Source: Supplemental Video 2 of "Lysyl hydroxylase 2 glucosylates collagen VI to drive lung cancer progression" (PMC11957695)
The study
The authors use mouse lung adenocarcinoma cell lines to ask what the galactosylhydroxylysyl glucosyltransferase (GGT) domain of LH2 does in tumour cells and in the collagen around them.

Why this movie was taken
It compares focal adhesions in live 344SQ cells. Left of the dashed line, parental cells (label "344SQ P"); right, CRISPR-edited cells with a homozygous LH2 W75A mutation, designed to inactivate the GGT domain (label "344SQ LH2-WA"). Cells were transfected with mCherry-paxillin, a focal adhesion marker (shown in grey), plated on type I collagen-coated glass and filmed by time-lapse TIRF with a 60x objective, which images only the surface next to the glass. Coloured arrows were added by the authors; in the matching figure, arrows mark focal adhesions. The paper analyses 60 min sequences; the frame interval and scale of this file are not given, and no clock is printed.

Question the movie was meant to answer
How do focal adhesions behave over time in cells with the LH2 W75A mutation compared with parental cells?

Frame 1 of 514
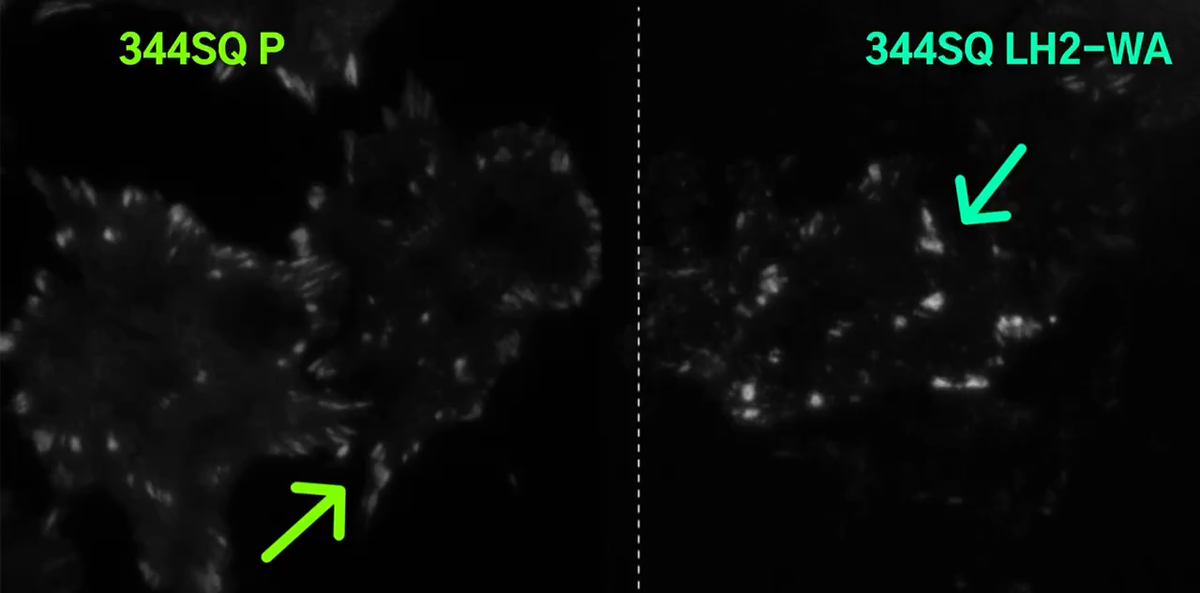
These lung adenocarcinoma cells grip collagen I through focal adhesions, where integrins bind the matrix and talin, vinculin and paxillin couple them to actin. In migrating cells generally, small adhesions form behind the advancing edge. Some elongate under actomyosin pull, and they must later be dismantled, partly through FAK-Src signalling, for the cell to move on. mCherry-paxillin reports where these complexes sit and, over time, how long they last. LH2 works upstream, in the secretory pathway, where its GGT domain adds glucose to galactosylated hydroxylysines on collagen [PMC8055892]. The W75A mutation tests whether losing that activity alters adhesion turnover. Because both lines sit on supplied collagen, any effect probably comes from matrix the cells make themselves or from another LH2 substrate.

At the start, the parental cells are spread and attached largely at their margins: paxillin marks many small adhesions along the edges, several of them elongated and pointing inward as if aligned with pulling actin bundles. The left-hand cell has few beneath its centre, but the right-hand cell also has a scatter of compact ones under its body. In the mutant cells, paxillin is gathered into chunkier, brighter clusters, several of them apparently under the cell body. That could mean adhesions that persist and enlarge, but differences in reporter expression could also raise brightness, and one frame cannot show lifetime.

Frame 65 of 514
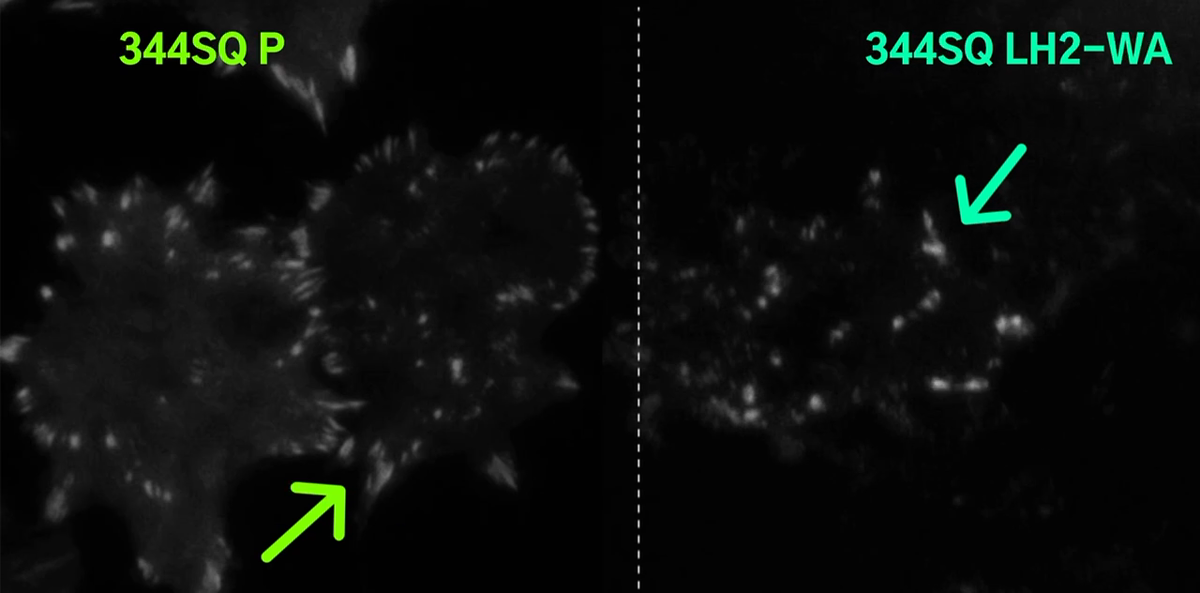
The parental cells are rebuilding their grip at the margin, assembling adhesions where the edge pushes out and losing them where it pulls back. Below the right-hand cell, a faint paxillin spot ahead of the edge grows into a large elongated adhesion at the tip of a new protrusion, and another point forms on that cell's outer side. That growth and elongation fits integrin complexes recruiting paxillin while actomyosin loads them. Along its upper edge, a spiky projection gives way to a rounded rim of short radial adhesions. The neighbouring cell adds adhesions along its top edge as its upper-left corner withdraws. Turnover is selective, since many parental adhesions persist, including the arrowed group.

In the mutant cells, most large clusters stay in place, including the arrowed one, while weaker spots around them change. These clusters persist without enlarging, and a few thin or break up, so slower disassembly is possible but not yet shown.

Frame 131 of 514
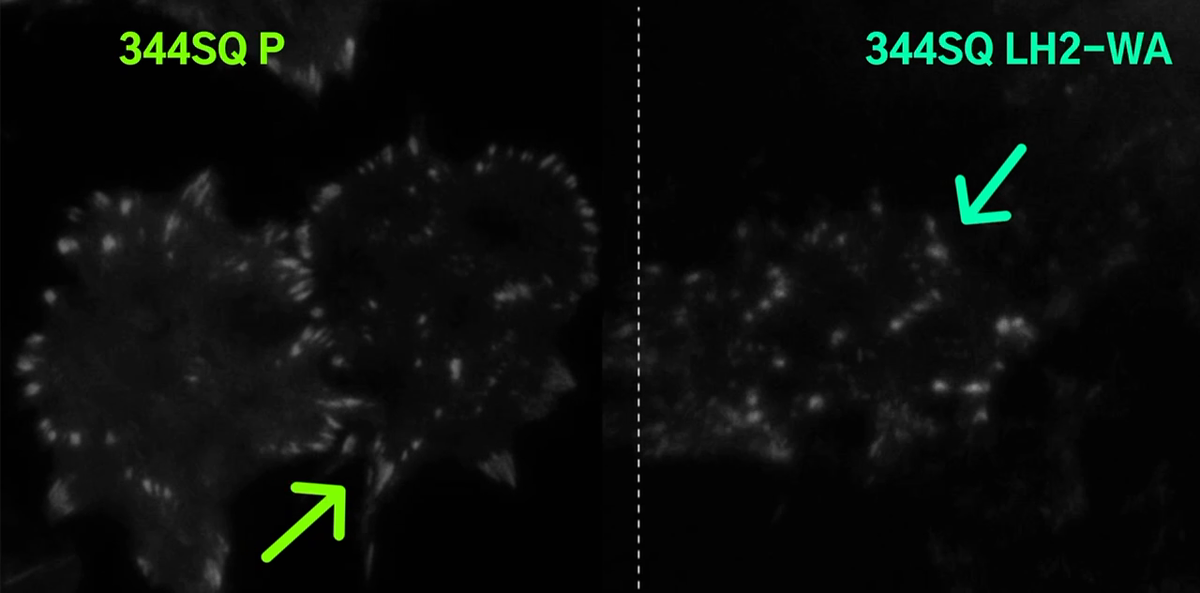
The parental cells are pulling in some attachment points while holding others, and adhesions at the withdrawing sites move with the edge. On the left-hand cell's outer side, a large tip adhesion shifts inward early in the interval and resolves into two shorter ones that then move little. This probably means contraction makes the adhesion slide, losing paxillin on its outer side and regaining it inward, though replacement by new adhesions would look similar. The cell above also draws in its pointed tip. Near the arrow, the adhesion group persists as a faint thin process comes to extend beyond it, either a retraction fibre or a fine protrusion.

In the mutant cells, the spot at the top edge is lost and the compact central cluster opens into a row of smaller spots, so large sites there can come apart. The arrowed cluster keeps both its parts; it dims, but its main spot dims no more than the stable paired adhesions, so that is not disassembly. The two bright groups on the right flank remain, while patches of fine spots spread along the lower edge as it pushes outward. Mutant adhesions are therefore not simply frozen.

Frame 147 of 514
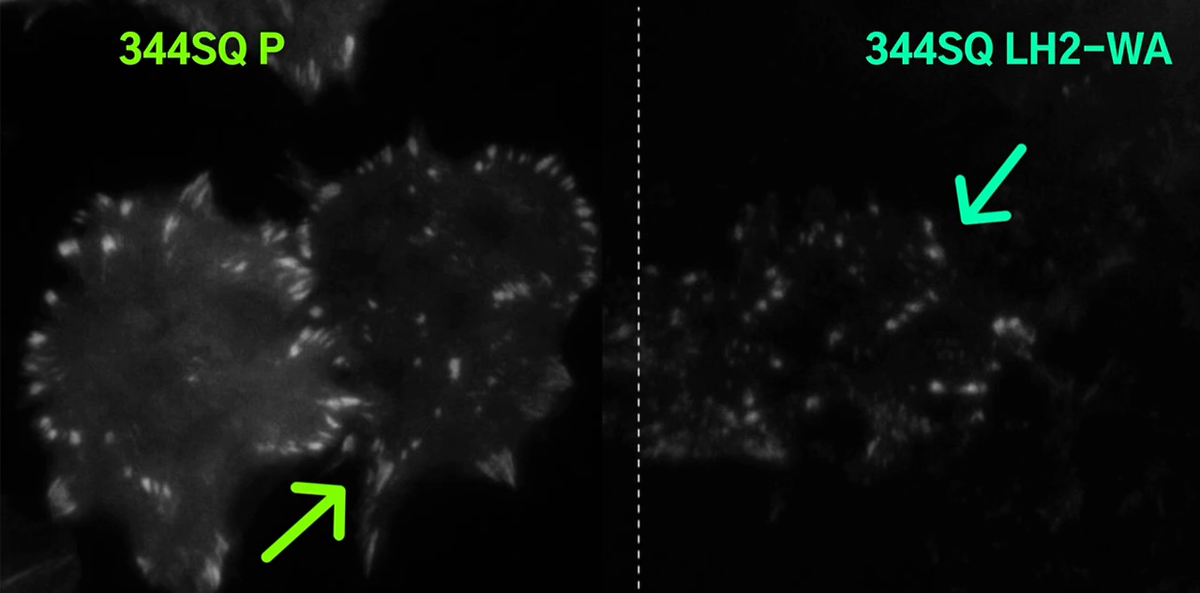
Over this short interval both lines mostly hold the adhesions they have, so turnover is slow on this timescale and the interval cannot separate their adhesion lifetimes. In the parental cells, the marginal rows, including those where the two cells meet, stay in place. Change is confined to the edge: the right-hand cell extends faint, fine spikes from its upper-left corner, probably filopodia or retraction fibres, and the paxillin-rich fan on its outer side shrinks slightly. The thin process below the arrow remains and becomes more distinct. The left-hand cell's diffuse glow rises and falls between frames, so it probably reflects illumination or focus rather than paxillin leaving adhesions.

In the mutant cells, the upper cluster on the right flank loosens into several adjoining spots, while the paired adhesions below stay anchored and a weaker spot beside them fades. This suggests local remodelling within a lasting attachment site, with paxillin redistributing among neighbouring complexes, though a slight focus change could also resolve spots that were already there.

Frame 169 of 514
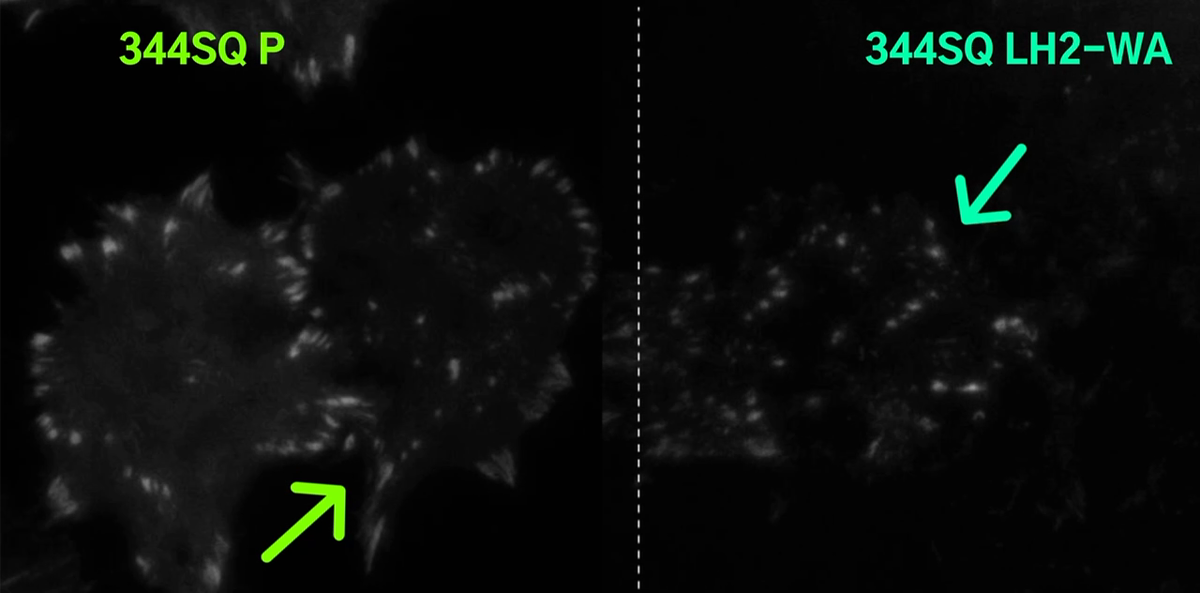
Both lines again keep most of their adhesions, so integrin attachments outlast this interval and the visible remodelling is confined to a few parental edges. Near the arrow, the left-hand parental cell's lobe keeps its long tip adhesion while fine paxillin streaks come to lie just beyond it and a bright spot behind it weakens. This probably reflects assembly at the front with loss behind, though overlap with the neighbouring cell makes ownership uncertain. In the thin process below the arrow, paxillin gathers into a more distinct elongated patch toward the far end. That favours an adhesive anchor under tension over a bare retraction fibre, but does not show whether the process is advancing.

In the mutant cells, the paired adhesions and the loosened cluster on the right flank persist, as do spots near the arrow. Both panels dim late, including the parental cell's diffuse signal, so this slight fading is not evidence of disassembly.

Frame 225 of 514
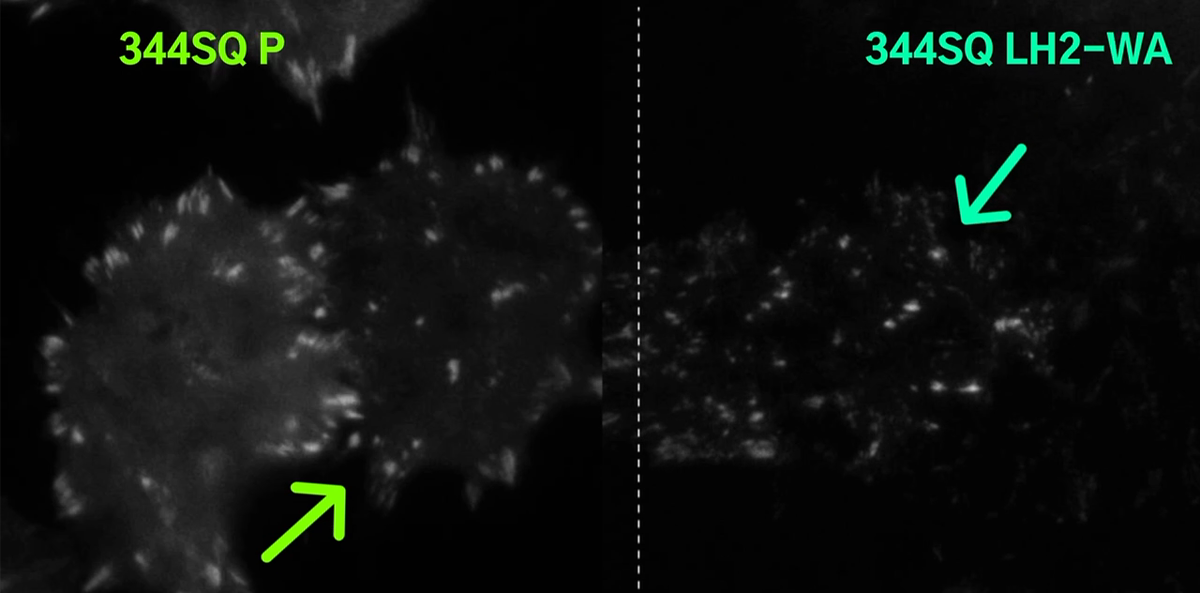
The right-hand parental cell lets go of its lower process, so the anchor that held through the last interval is now released or dragged inward. The paxillin-marked end below the arrow shortens toward the cell body over several frames until only a short, ragged cluster is left, as expected if contraction overcomes the integrin-collagen bonds. The same cell pushes its outer flank outward, and late in the interval it sends a thin spike from its upper edge. The left-hand cell draws in its upper-left margin: bright adhesions there shift inward and re-form as closely packed radial ones, while its row facing the neighbour stays anchored. Its rising diffuse glow may mean more membrane near the glass or an illumination change, not new adhesions.

The mutant cell extends its upper edge past the arrowed adhesion, and a broad patch of fine paxillin spots, probably nascent adhesions under a thin lamella, spreads across the new ground. The narrow upper part of the arrowed cluster loses its paxillin as this happens, while its compact lower spot stays, as do the paired adhesions and the right-flank cluster. A faint spot also becomes clearer beside the pair. New assembly and local loss thus continue beside long-lived sites.

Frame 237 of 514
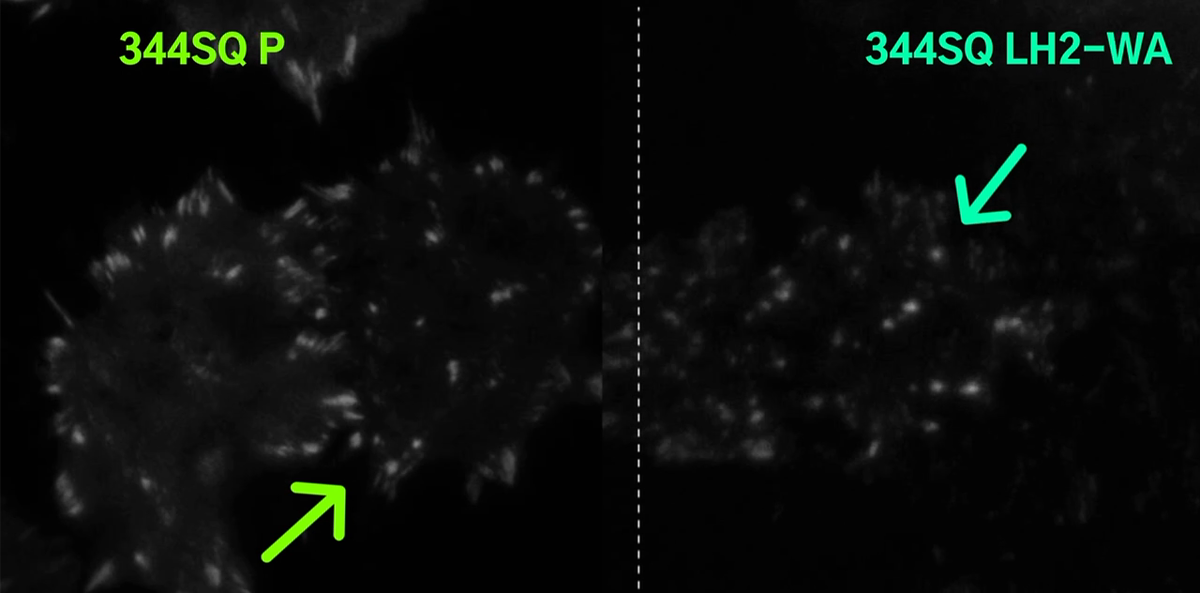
Both lines hold nearly all their adhesions through this short interval, so integrin-collagen attachments again outlast it and it cannot separate their turnover rates. In the left-hand parental cell, the radial adhesions re-formed along the withdrawn upper-left margin and the row facing its neighbour stay put. Its contractile edge has therefore probably settled on new anchors for now. Just below that margin, a fine paxillin-marked spike lengthens outward, more likely a filopodium probing the collagen than a retraction fibre, since the nearby edge does not visibly draw back. The same cell's diffuse glow falls, recovers and falls again while its adhesions remain, so the rise noted earlier was probably illumination or focus rather than more membrane near the glass.

In the mutant cells, the paired adhesions and the right-flank cluster persist. Fine spots blur together at the end across the whole panel, which indicates lost focus, not disassembly of nascent adhesions.

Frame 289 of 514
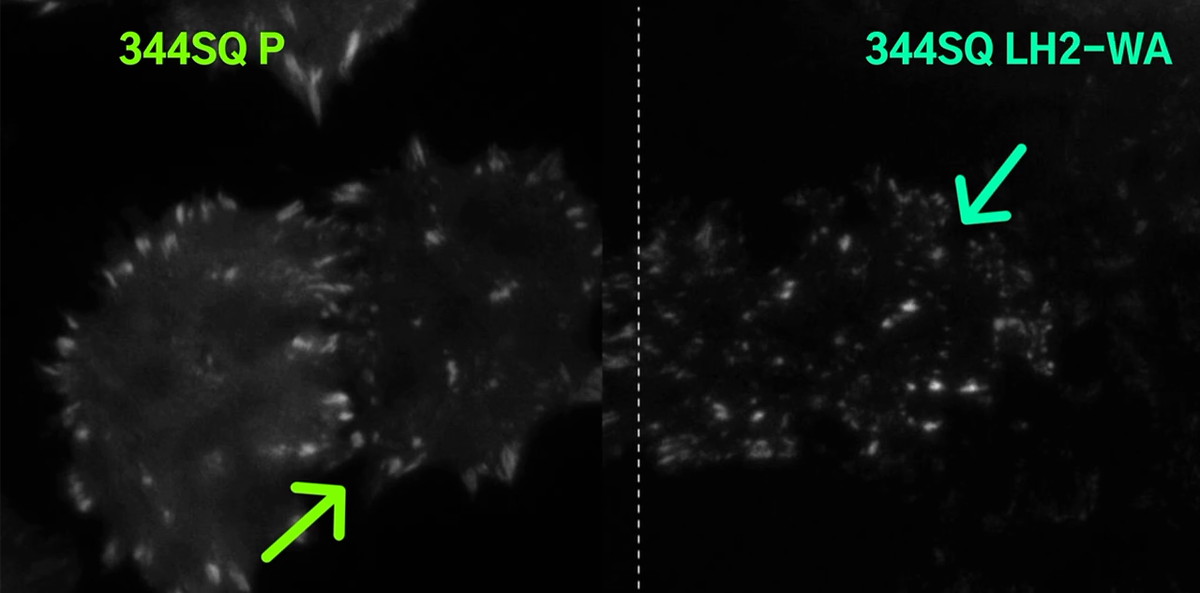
The left-hand parental cell spreads into the cell-free bay beside the arrow while it draws in its upper edge. A faint sheet carrying unbound paxillin fills the bay, rising from near background to about half the brightness of the cell body, as expected if a lamella advances between the cell's lobe and its lower body. Its pointed top flattens gradually and the adhesions there become a row of short radial ones, as expected if contraction drags or replaces anchors. The fine outer spike shortens early until only a small paxillin-marked tip remains, which fits a filopodium that probed and retracted. Where the cells meet, slanted streaks become longer and more parallel, probably as actin bundles pull on them. The right-hand cell's rounded upper rim becomes pointed, with elongated adhesions at new tips.

In the mutant cells, the paired and central adhesions persist and a third spot strengthens beside the pair, while a short streak starts to form at the tip of the advanced upper edge. On the right flank the inner cluster loses much of its paxillin relative to these stable sites as fine spots line the edge farther out, so that grip is being moved forward. Focus also returns across the panel, which sharpens small spots and exaggerates their gain but would not weaken the inner cluster.

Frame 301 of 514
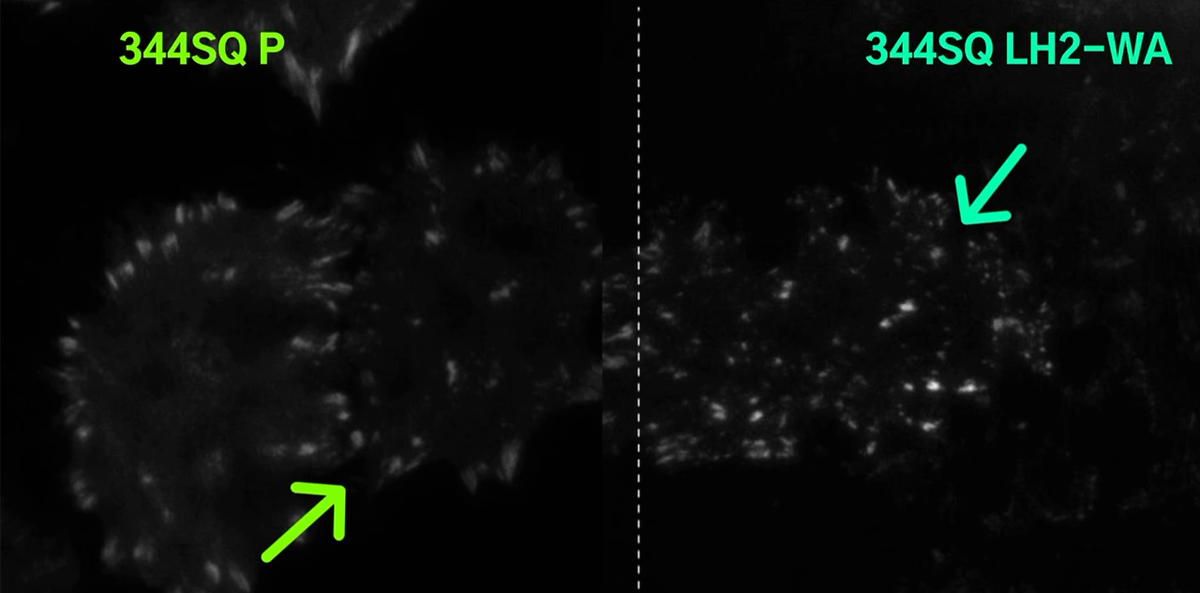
Both lines hold nearly all their adhesions over this short interval of three new exposures, so it cannot rank their turnover. In the left-hand parental cell, the short radial adhesions along the flattened upper margin and the slanted streaks facing the neighbour stay in place, so the contracted edge probably remains anchored. The diffuse signal drops abruptly, partly recovers and drops again, while the adhesions keep their contrast above it, which fits excitation reaching less far into the unbound paxillin pool or a focus change rather than paxillin leaving them. The bright pair just above the arrow looks weaker mainly because it lies in that haze. The sheet that entered the bay by the arrow stays spread there.

In the mutant cells, the paired and central adhesions persist, and the third spot beside the pair and the streak at the upper edge grow a little brighter. The right flank keeps a weaker inner part behind a rim of fine outer spots, continuing its remodelling, although slightly sharper focus could give part of this appearance.

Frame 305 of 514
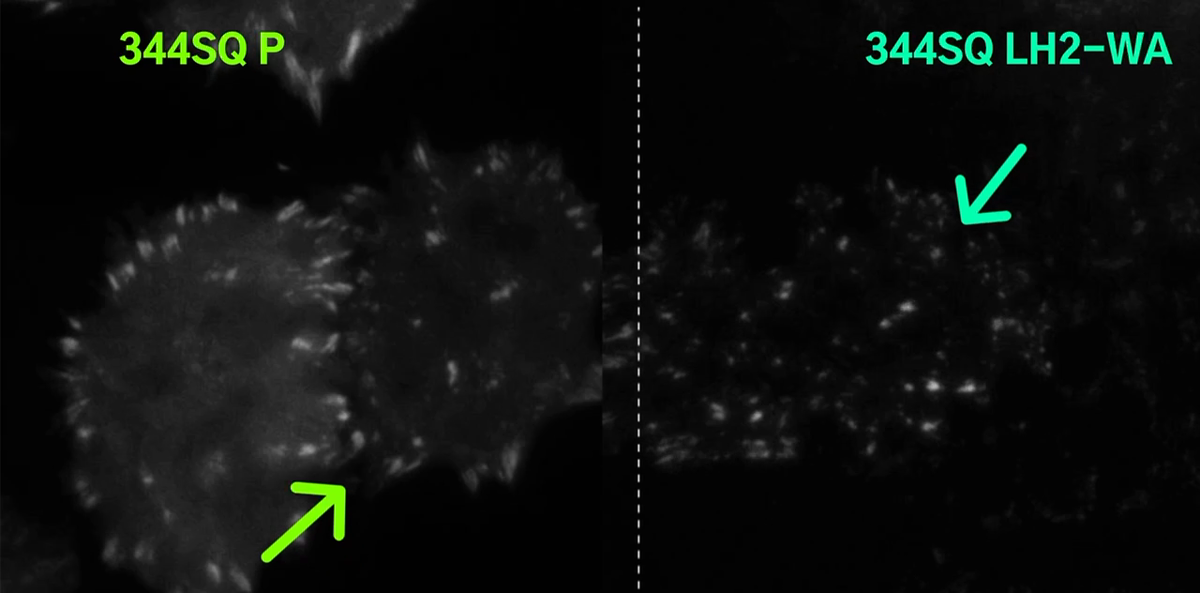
Neither line visibly remodels its adhesions here, where only one new exposure arrives, so the interval is too short to test turnover in either. In the left-hand parental cell, the diffuse signal rises sharply again, in step with the other parental cells, yet the upper radial row and the streaks facing the neighbour keep their positions, shapes and contrast above the haze. Paxillin recruitment at individual sites would do the opposite, strengthening adhesions against the background, so deeper excitation or a focus change is the likelier cause.

In the mutant cells, the paired and central adhesions stay anchored. The right-flank spots and other fine spots dim, but so does the whole panel, so this is not evidence of disassembly. The opposite brightness shifts in the two panels mean that intensity alone cannot be used to compare the lines here.

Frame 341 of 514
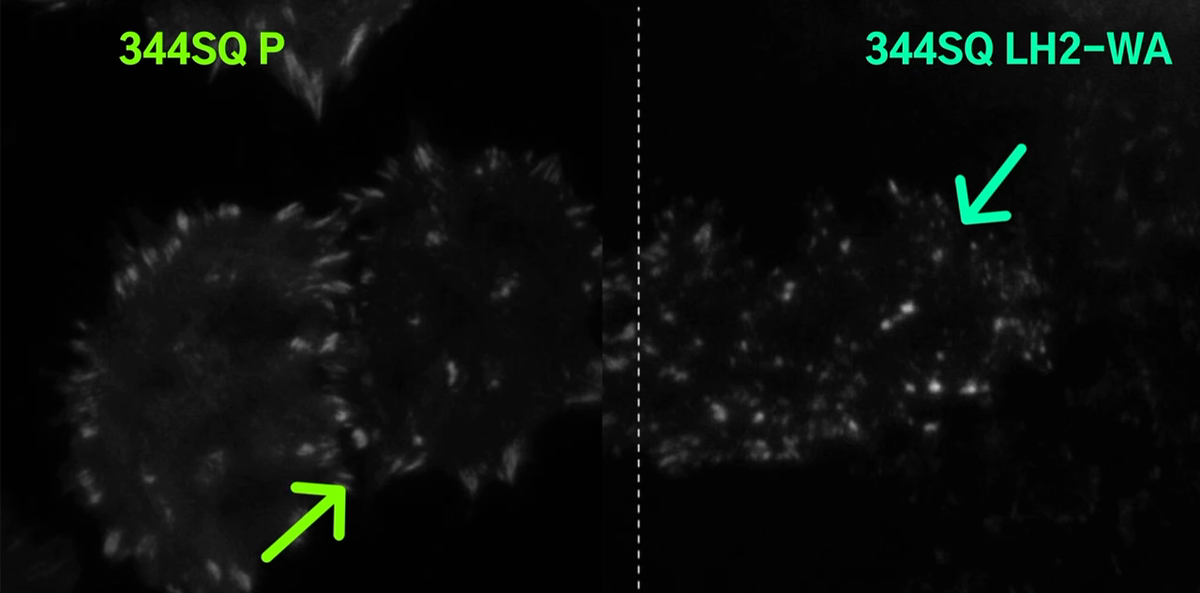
The left-hand parental cell finishes filling the bay beside the arrow and grips collagen along its new edge. The sheet there reaches the brightness of the rest of the cell body, and a row of short adhesions appears at its margin by the arrowhead. The streak row above, which used to mark the edge, now lies inside the cell and its inner end weakens even in frames of similar brightness, as expected when adhesions left behind an advancing margin are dismantled. The right-hand cell also pushes its upper corner over toward its neighbour: fine spots there give way to several elongated paxillin streaks, as expected when nascent adhesions mature along pulling actin. The left-hand cell's outer margin draws in slightly, lined by short radial adhesions, so that cell is shifting toward the contact. The rounded adhesion beside the arrow persists, and the final dimming of the haze is not disassembly.

In the mutant cells, the paired and central adhesions again stay put. Around them, fine spots near the upper edge thin out while the tip streak there strengthens, and more spots appear along the lower edge. This suggests short-lived small adhesions beside long-lived large ones, though focus changes could account for part of it.

